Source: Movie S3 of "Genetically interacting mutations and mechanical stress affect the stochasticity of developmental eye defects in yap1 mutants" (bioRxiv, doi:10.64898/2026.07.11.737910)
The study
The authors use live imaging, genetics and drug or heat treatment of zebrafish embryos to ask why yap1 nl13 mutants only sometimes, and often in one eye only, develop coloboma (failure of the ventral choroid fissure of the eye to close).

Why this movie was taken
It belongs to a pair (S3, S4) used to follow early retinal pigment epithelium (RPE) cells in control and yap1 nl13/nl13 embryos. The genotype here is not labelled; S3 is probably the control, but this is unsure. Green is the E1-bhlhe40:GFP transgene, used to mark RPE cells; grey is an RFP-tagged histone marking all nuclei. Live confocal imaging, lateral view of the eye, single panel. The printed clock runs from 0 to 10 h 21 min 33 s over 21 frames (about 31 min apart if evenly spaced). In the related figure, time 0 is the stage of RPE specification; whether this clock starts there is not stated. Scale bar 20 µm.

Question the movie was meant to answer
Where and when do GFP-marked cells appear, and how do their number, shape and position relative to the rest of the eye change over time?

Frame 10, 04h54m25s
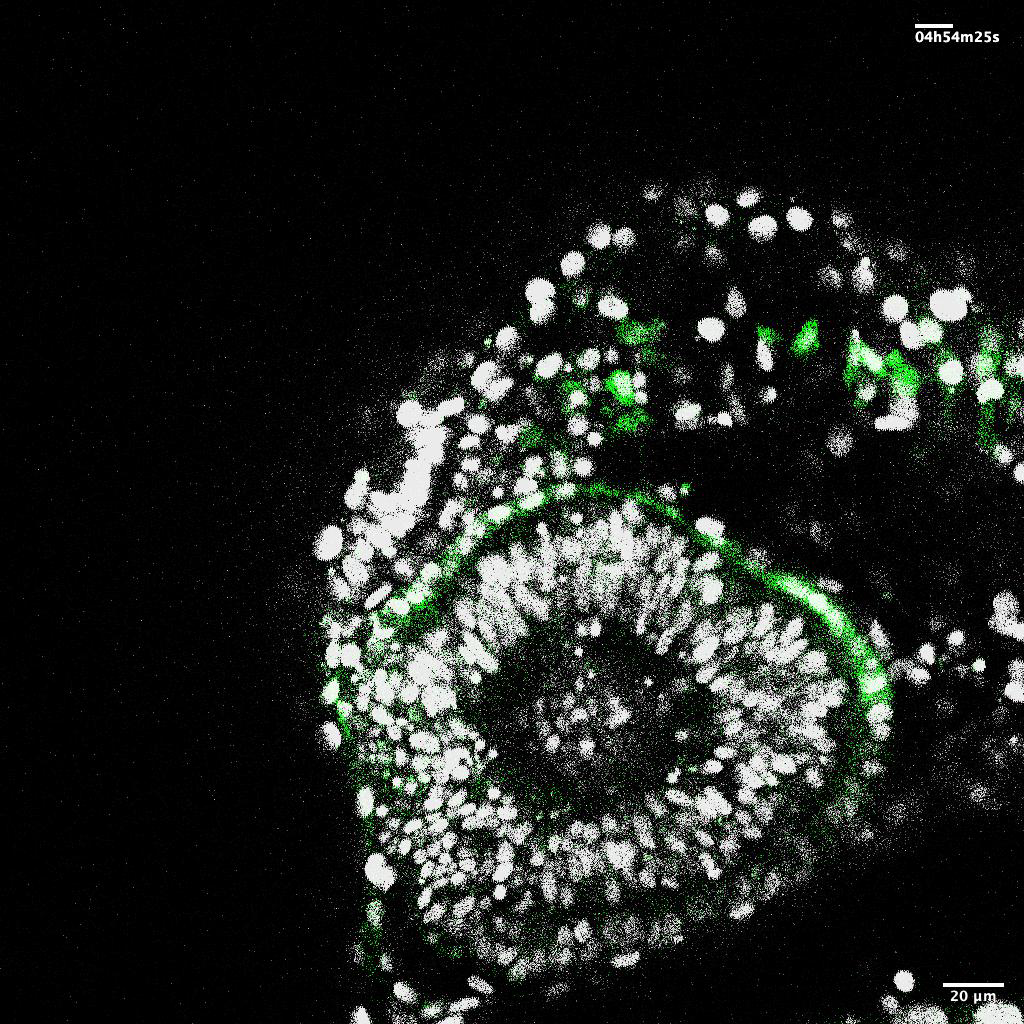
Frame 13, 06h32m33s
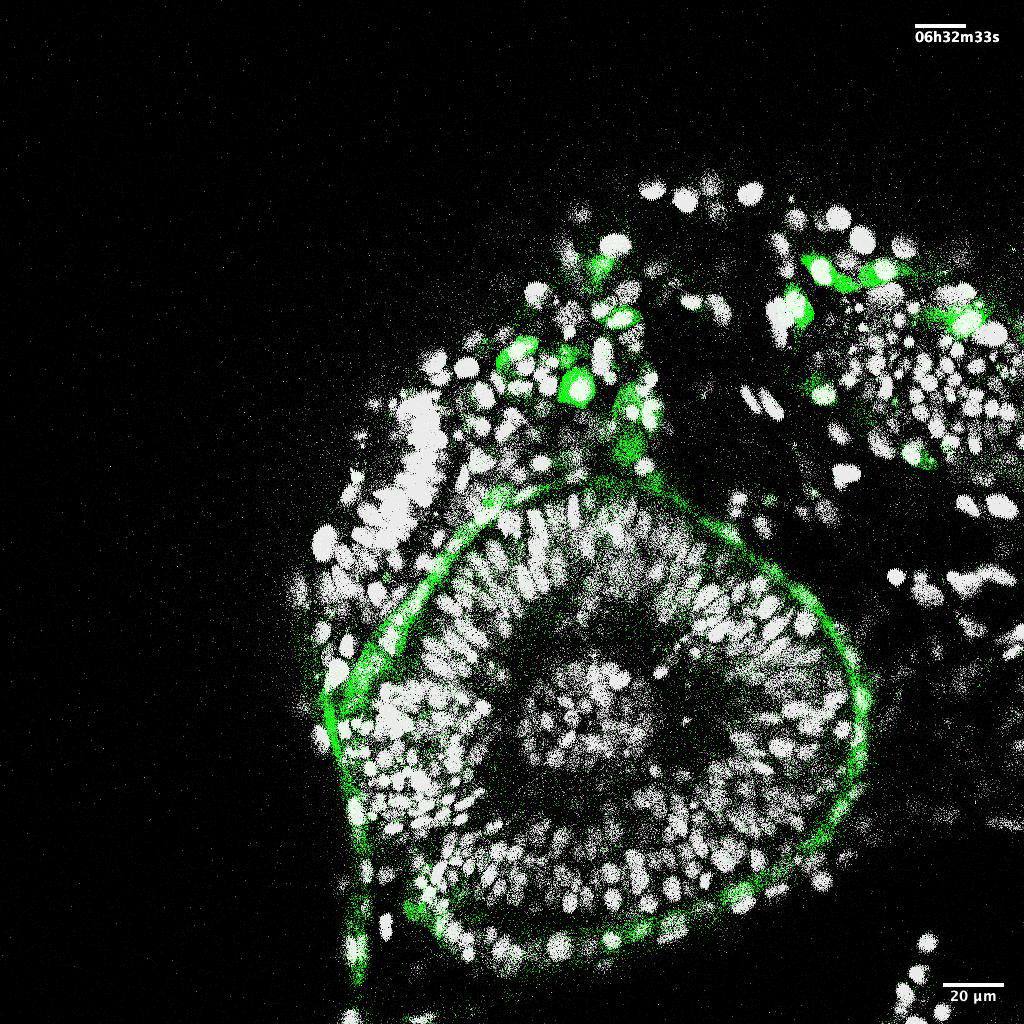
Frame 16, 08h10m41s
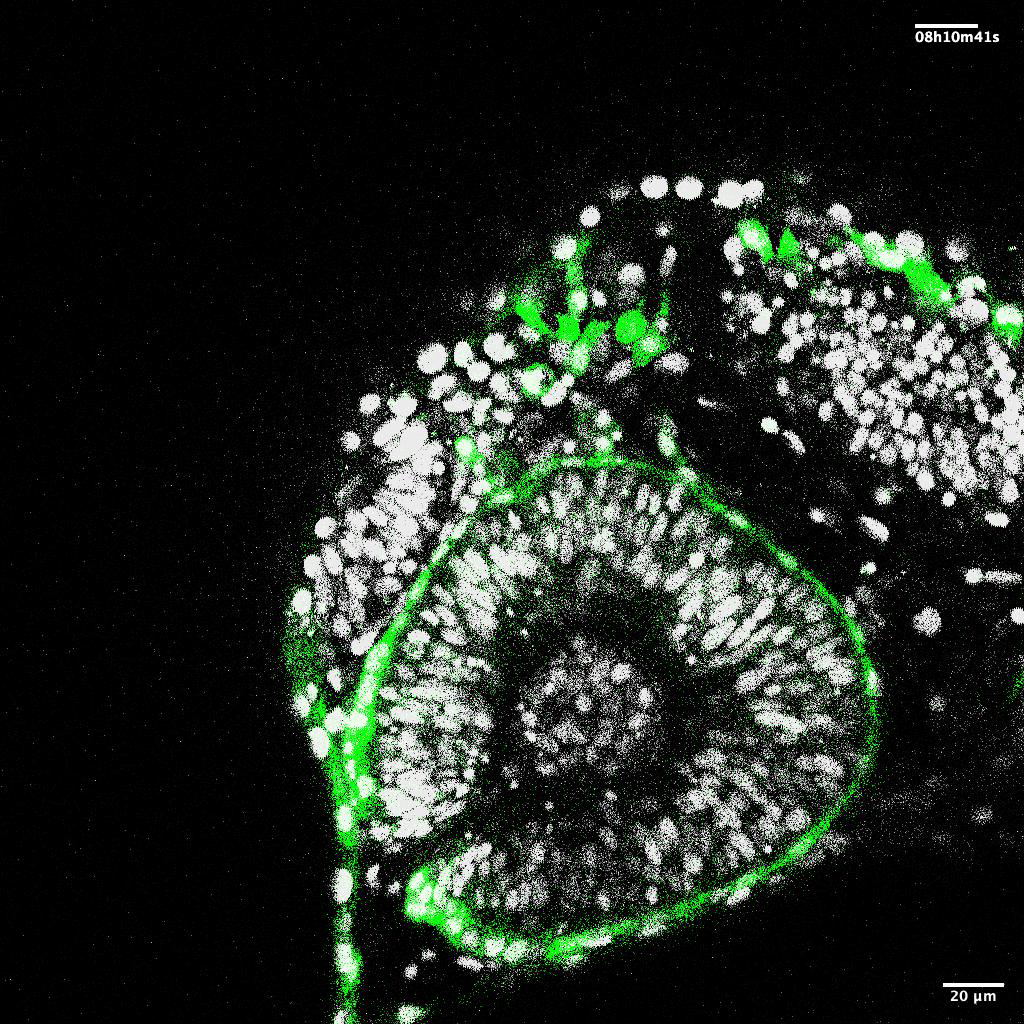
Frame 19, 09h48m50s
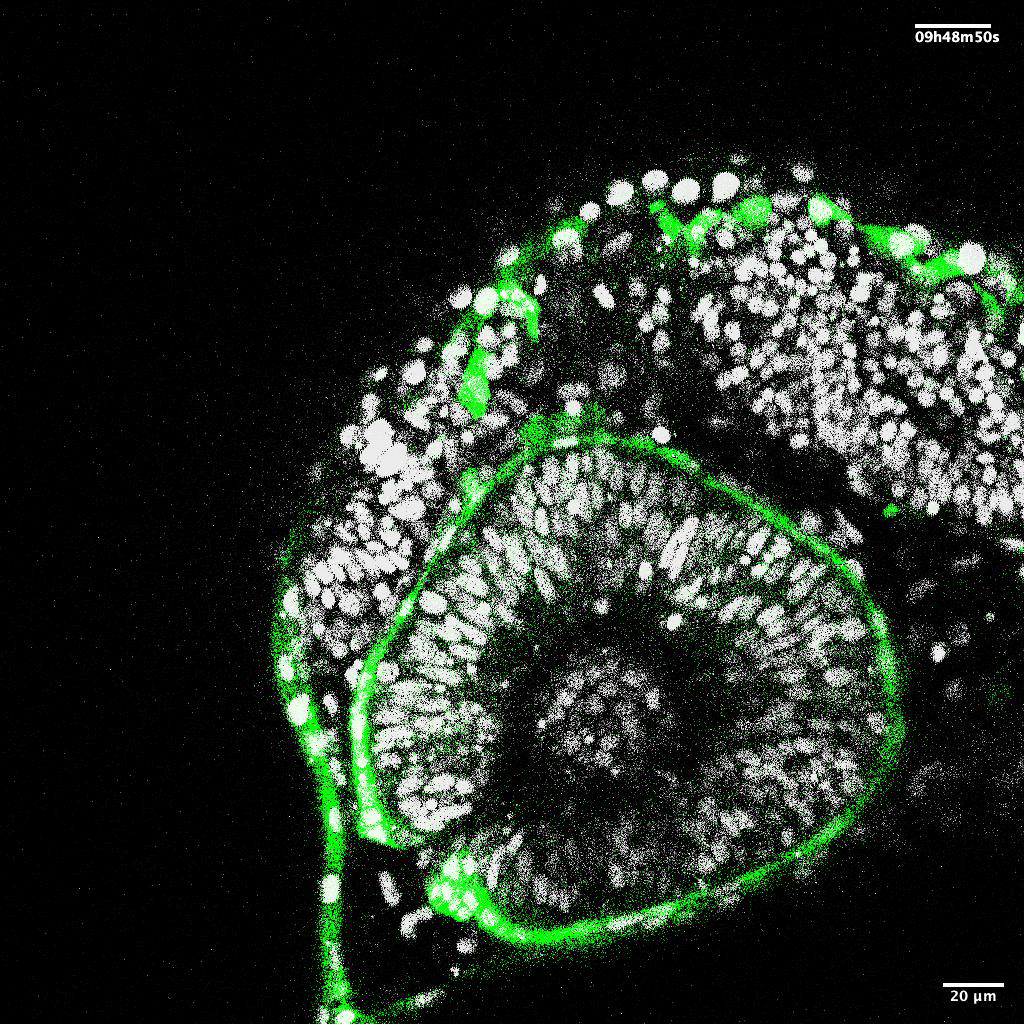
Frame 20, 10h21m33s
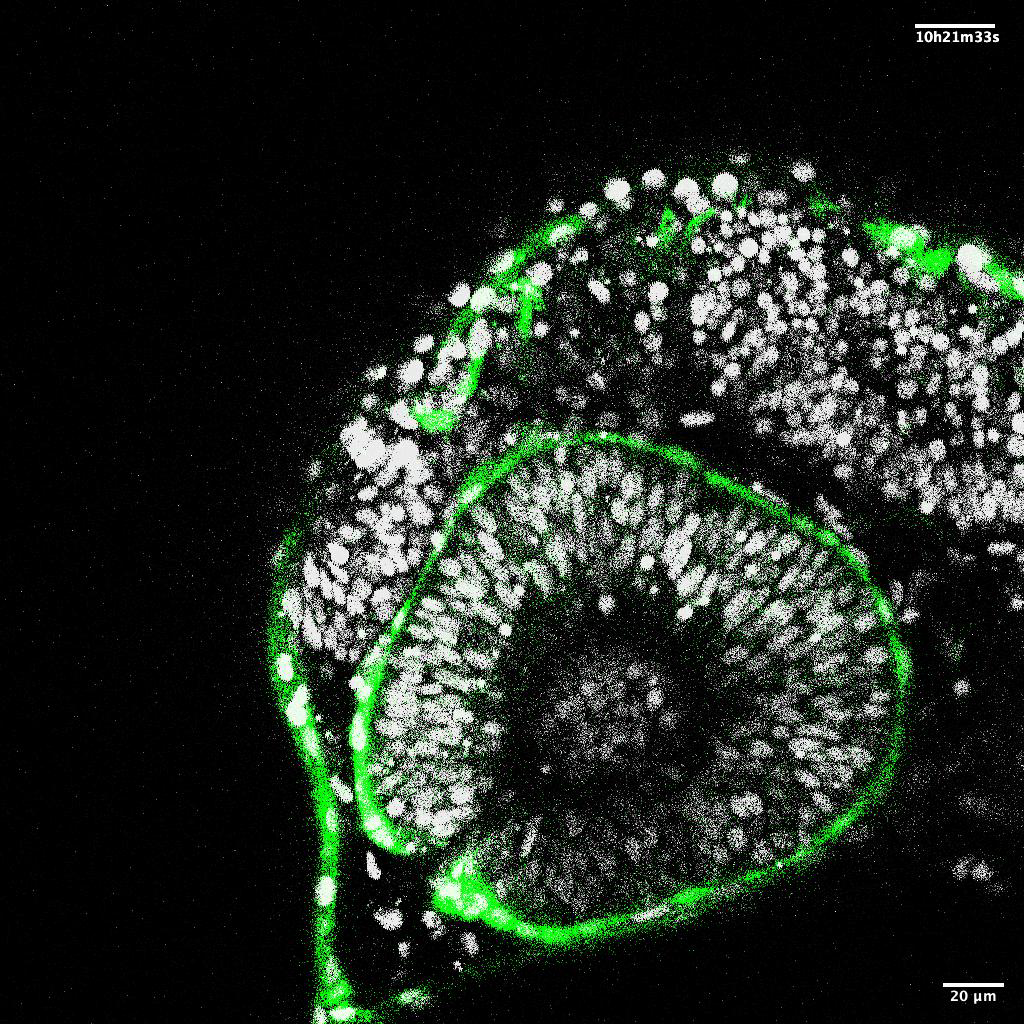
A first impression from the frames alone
A second site of reporter signal at the ventral lip lights up ahead of the RPE front. A small labelled patch is clear at the lip by about frames 12-13, while the stretch behind it is still weak. That stretch then fills in and the patch becomes a crowded bright cluster. Local activation, in ciliary-margin or stalk-derived cells or in late RPE, would mean that ventral coverage does not depend only on spreading from the dorsal domain. Cells entering from another plane could look the same.

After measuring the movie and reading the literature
Known margin GFP probably precedes RPE at lip
In one optical slice of one fish eye, green reporter signal appears at the back lip of the ventral fissure about one and a half to two hours before the spreading pigment-layer signal joins it; this probably reflects a published switching-on of the same reporter at the retinal margin, but cell identity and depth were not tested.

What could not be tested comes first: there is no z-stack, cell tracking or margin marker, so the origin of the signal is inferred. The count is one eye, one lip, one plane.

The eye's pigment layer (RPE) starts dorsally and stretches round the retina. The first reader noticed green reporter signal at the ventral fissure lip before the posterior edge of that sheet reached it.

The observation holds. With grey nuclei subtracted, the lip is insecure at frame 11 and clear at 12-13 (peak 51, then 113), while the window beside it reads 35 and 26. At a threshold set from retinal background, the unlabelled stretch behind the lip is about 59, 37, 21 and 8 um in frames 12-15, closed by 16. At a lower threshold it is dim rather than empty from frame 13, and other small patches lie ahead of the continuous front at frame 12. So the lip leads, along a ragged edge. The patch becomes a crowded cluster curving round the lip. Repeated frames, saturation or surface bleed do not explain it.

The interpretation is partly supported. Local switching-on is plausible, but probably in margin cells, and that is known: the paper that made this line reports reporter onset in the posterior, and less in the anterior, ciliary margin between 20 and 22 hpf, and excludes it when measuring RPE. If RPE onset here is 16-17 hpf, frames 12-13 fall in or near that window (inference). That paper's passages do not name the fissure lip, so the match is also inferred. In 2 of 2 later movies viewed, both lips carry bright GFP, in S6 in tall cells continuous with retina. Fissure pioneer cells that resemble RPE but lack its markers are described.

A second source of ventral RPE is not supported: labelled dorso-medial cells were found throughout the RPE. Dorsal RPE entering from another depth remains a serious rival (about 30%), since gradual brightening would look the same.

Repeats count against certainty: 0 of 2 same-stage movies show a clear patch, though the lip is not clearly in plane in S1 and background is high in S2. The nasal-lip control was contaminated by surface signal. S4 was unavailable and S3's genotype is unlabelled, so nothing follows about yap1.

The source paper uses S3/S4 for number and coverage; no passage found mentions this onset, and Fig. 3 shows the bright lips later. A practical caution (inference): coverage measured from this reporter after about 20 hpf may include margin cells.

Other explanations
1) Dorsal-origin RPE wrapping over the back of the cup and entering this plane at the lip (about 30%). For: single section of a changing cup (the lens comes into plane around f8-9), ragged patches along the whole ventral edge, known stretching round the back of the retina. Against: crowded cluster that does not flatten. Gradual brightening does not discriminate: slow entry through the focal plane looks the same. Not excluded. 2) New RPE specified locally at the lip, or stalk-derived cells (about 6%). For: looks disconnected in plane. Against: Kaede origin of RPE; temporal-margin cells arise within the optic vesicle, not with stalk and nasal-margin cells in the midline. 3) Mesenchyme, surface bleed or display artefact (about 4%). For: surface GFP rises in parallel (32, 51, 79, 108 in f11-14). Against: a dark space separates lip and surface, and signal continues into the eye. Saturated nuclei hide green but do not create it.

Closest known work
Nearest: PMC8530511 (opened by keyword; makes this reporter): same line, onset in posterior > anterior CMZ at 20-22 hpf, excluded by those authors from RPE volume; Kaede-labelled dorso-medial cells found throughout the RPE. What is left as new is descriptive: in one plane, signal at the temporal fissure lip is separated from the posterior RPE front by a dim stretch that closes in about two hours. PMC7215994 (opened): fissure pioneer cells look like RPE progenitors but lack RPE markers and join neural retina; other markers, later stage. PMC6262791 (opened): temporal and nasal margins have different origins; no RPE reporter. PMC8116109 (opened): RPE stretches round the back of the retina. PMC4582179 (opened): yap nl13 RPE deficits restricted to the ventral eye; no reporter onset. PMC6207792 (opened): review of RPE spreading. PMC13015408 (not opened, search hit only): yap1/wwtr1 expressed at fissure edges.

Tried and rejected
Noise (null from retina, two thresholds), frame duplication, saturation masking and surface bleed were checked; none explains the patch at f12-16. S1 and S2 were searched for the same patch: 0 of 2, not decisive. The nasal-lip measurement failed as a control (window contaminated). Kinetics do not separate in-place activation from slow entry through focus. No tracking was attempted across 33-minute steps; no z-stack or marker exists here.

